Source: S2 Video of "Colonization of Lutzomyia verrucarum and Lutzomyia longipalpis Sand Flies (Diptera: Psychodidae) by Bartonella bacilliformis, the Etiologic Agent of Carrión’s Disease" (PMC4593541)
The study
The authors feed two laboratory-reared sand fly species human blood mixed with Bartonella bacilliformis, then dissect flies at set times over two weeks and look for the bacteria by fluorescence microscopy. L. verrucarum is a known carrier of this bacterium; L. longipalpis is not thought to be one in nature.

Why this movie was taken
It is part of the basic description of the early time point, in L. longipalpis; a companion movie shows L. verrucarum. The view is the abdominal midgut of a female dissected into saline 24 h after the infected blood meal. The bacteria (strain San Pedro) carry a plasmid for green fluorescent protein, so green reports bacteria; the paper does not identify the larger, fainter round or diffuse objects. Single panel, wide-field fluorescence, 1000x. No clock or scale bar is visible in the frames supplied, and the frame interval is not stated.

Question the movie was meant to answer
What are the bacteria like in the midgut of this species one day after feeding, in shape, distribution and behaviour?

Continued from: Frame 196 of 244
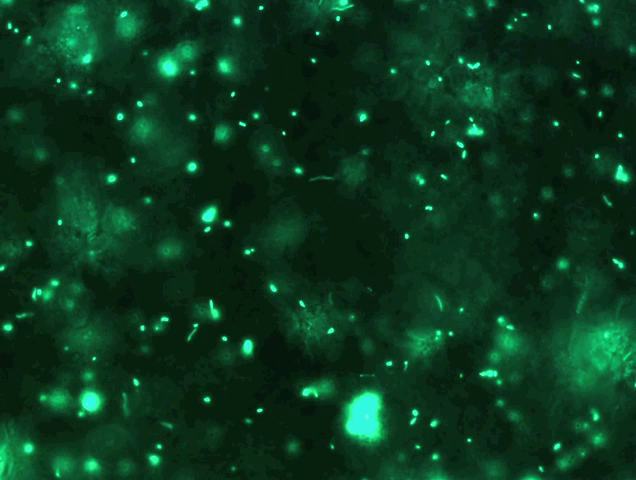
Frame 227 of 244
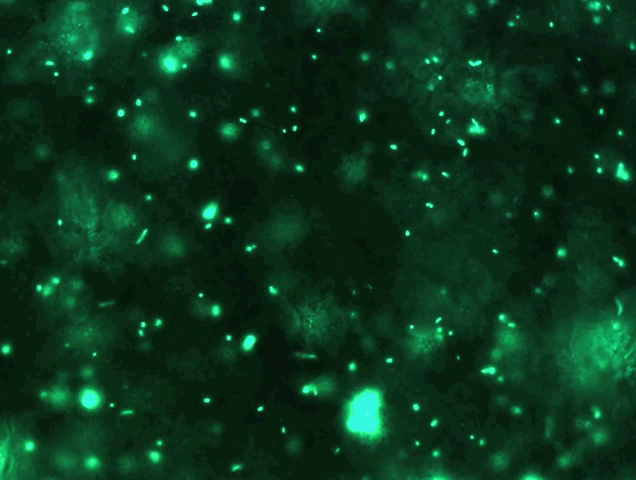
Some of the bacteria continue to alternate rest with movement, and here both switches can be followed in single individuals. In the lower left, a rod rests for much of the interval, creeping slightly, then becomes a short streak and swims away past the branched haze for about nine successive frames. A second resting rod nearby leaves on a different heading at almost the same moment. Beside the round bright clump the reverse happens: one resting bacterium is lost, while a streak approaches, shortens to a dot and stays put. Two bacteria over the spiky haze left of the large aggregate are also gone. This strengthens the idea that some are only loosely held, though a pause beside a clump does not prove adhesion.

A third behaviour is slower: a dot creeps along the oval body's hazy edge in small steps, more like tethered jiggling or local drag than a run.

Fresh streaks still point in different directions while the aggregate and most dots keep their arrangement. Swimming therefore persists, so at least some bacteria are evidently alive and energised after a day in this host's gut.

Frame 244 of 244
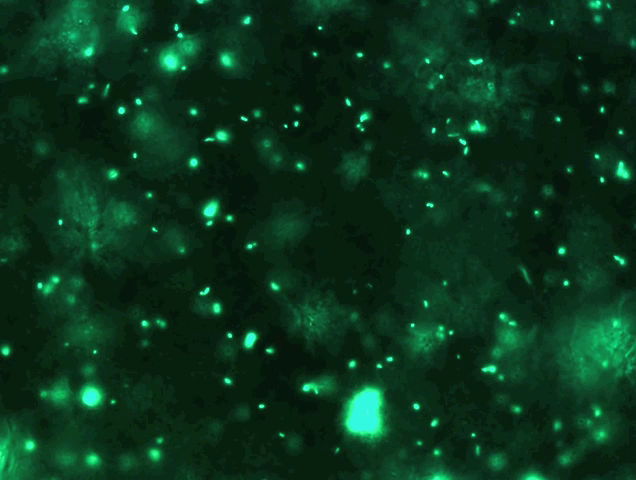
The swimming minority is still active at the end, and bacteria again settle as well as leave. Right of the branched haze, a streak shortens and is replaced by a compact rod that then stays put, probably a swimmer stopping. Another bacterium appears at the haze's base and then barely creeps, while a short rod farther right makes a series of similar steps the same way, about eight rod lengths in all, ending beside a hazy pair. That persistence favours a directed run over Brownian motion. A mid-field dot gains several close neighbours, so small groups can form by arrival, without division, though whether they adhere is unknown.

Not all movement is propulsion: one bright body wavers back and forth as it sharpens, fitting passive jostling. The large aggregate and most dots stay in place. Swimming has also thinned: the paths traced over equal spans cover about a quarter less of the field than soon after this depth came into focus. Swimmers may be stopping or leaving this thin layer, and slow fading or light damage could contribute.

One day after feeding, *L. longipalpis* thus holds many short, scattered rods and some aggregates, with a motile minority. This shows early survival in an unlikely natural carrier, but neither multiplication nor escape from the meal, and motility was seen only after dissection into saline.

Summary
In the sand fly midgut, ingested *Bartonella* must survive digestion of the blood meal and, as known from other work, escape its peritrophic matrix to persist. One day after feeding, GFP marks many bacteria in *L. longipalpis* gut contents, as scattered dots, short rods, small groups and bright clumps (frame 1). Through frames 2–102, most bacteria jiggle, tumble or drift slowly in layers sliding past one another, and groups near a branching mesh stay anchored, but a few travel many rod lengths on their own paths. One rod keeps its axis along its path as that path curves (frames 56–82). Ringed bodies repeatedly become dots or rods as focus changes, so many are defocused bacteria rather than infected cells. Stage movements (frames 102–111 and 127–133) bring in neighbouring contents with a similar mixture, so their streaks are not swimming. Once a second area is still and refocused (frames 156–244), a minority of bacteria make long curved runs on all headings, stopping and restarting, while most remain in place. Multiplication and escape from the meal are not seen.

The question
The movie answers this well for shape and behaviour, partly for distribution. Shape is clearest in frames 156–244: mostly short rods, with dots that are probably rods seen end-on or unresolved; the thread-like forms are moving rods smeared by the exposure. Bacteria are numerous, widely but unevenly scattered in both areas viewed (frames 1–127 and 133–244), and accompanied by clumps that are probably aggregates. Their position relative to the gut wall or peritrophic matrix, neither of which is labelled, is not shown. A minority swim: in frames 156–244 individuals can be followed for many frames along their own axes, at up to about three rod lengths per frame, while neighbours barely move. Sparser runs in frames 3–102 fit swimming too. Without a frame interval, speed cannot be given, and stillness does not prove death.

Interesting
First, neighbouring bacteria differ in motility (frames 156–244), and the area traced by swimmers falls by about a quarter by the end. Resting bacteria could lack flagella or energy, or be stuck to gut material, tissue or glass; they jiggle only about a third as much as dots in the first area. I am confident of the difference, not its cause, and only moderately of the decline, which focus or light could produce. Timed high-speed tracking with flagellar and viability staining, plus a flagellin mutant, would test this.

Second, bacteria leave and settle beside clumps (frames 178–244), so aggregates may exchange members with the free population. I am confident that individuals stop and restart (for example frames 189–196 and 217–227), but only moderately that they had been attached, because they can overlap clumps at another depth. Mixing differently labelled strains and following clumps in three dimensions would distinguish exchange from overlap.

Third, spiky clumps recur in both areas (frames 102, 127 and 133). At one focus a spiky clump resolves into curved, forking strands (frames 144–153), so at least this one is probably fibrous material rather than splayed rods. I am moderately confident of that, but not of its composition or why it fluoresces. Confocal stacks with chitin and fibrin labels, and uninfected fed flies as a control, could resolve it.

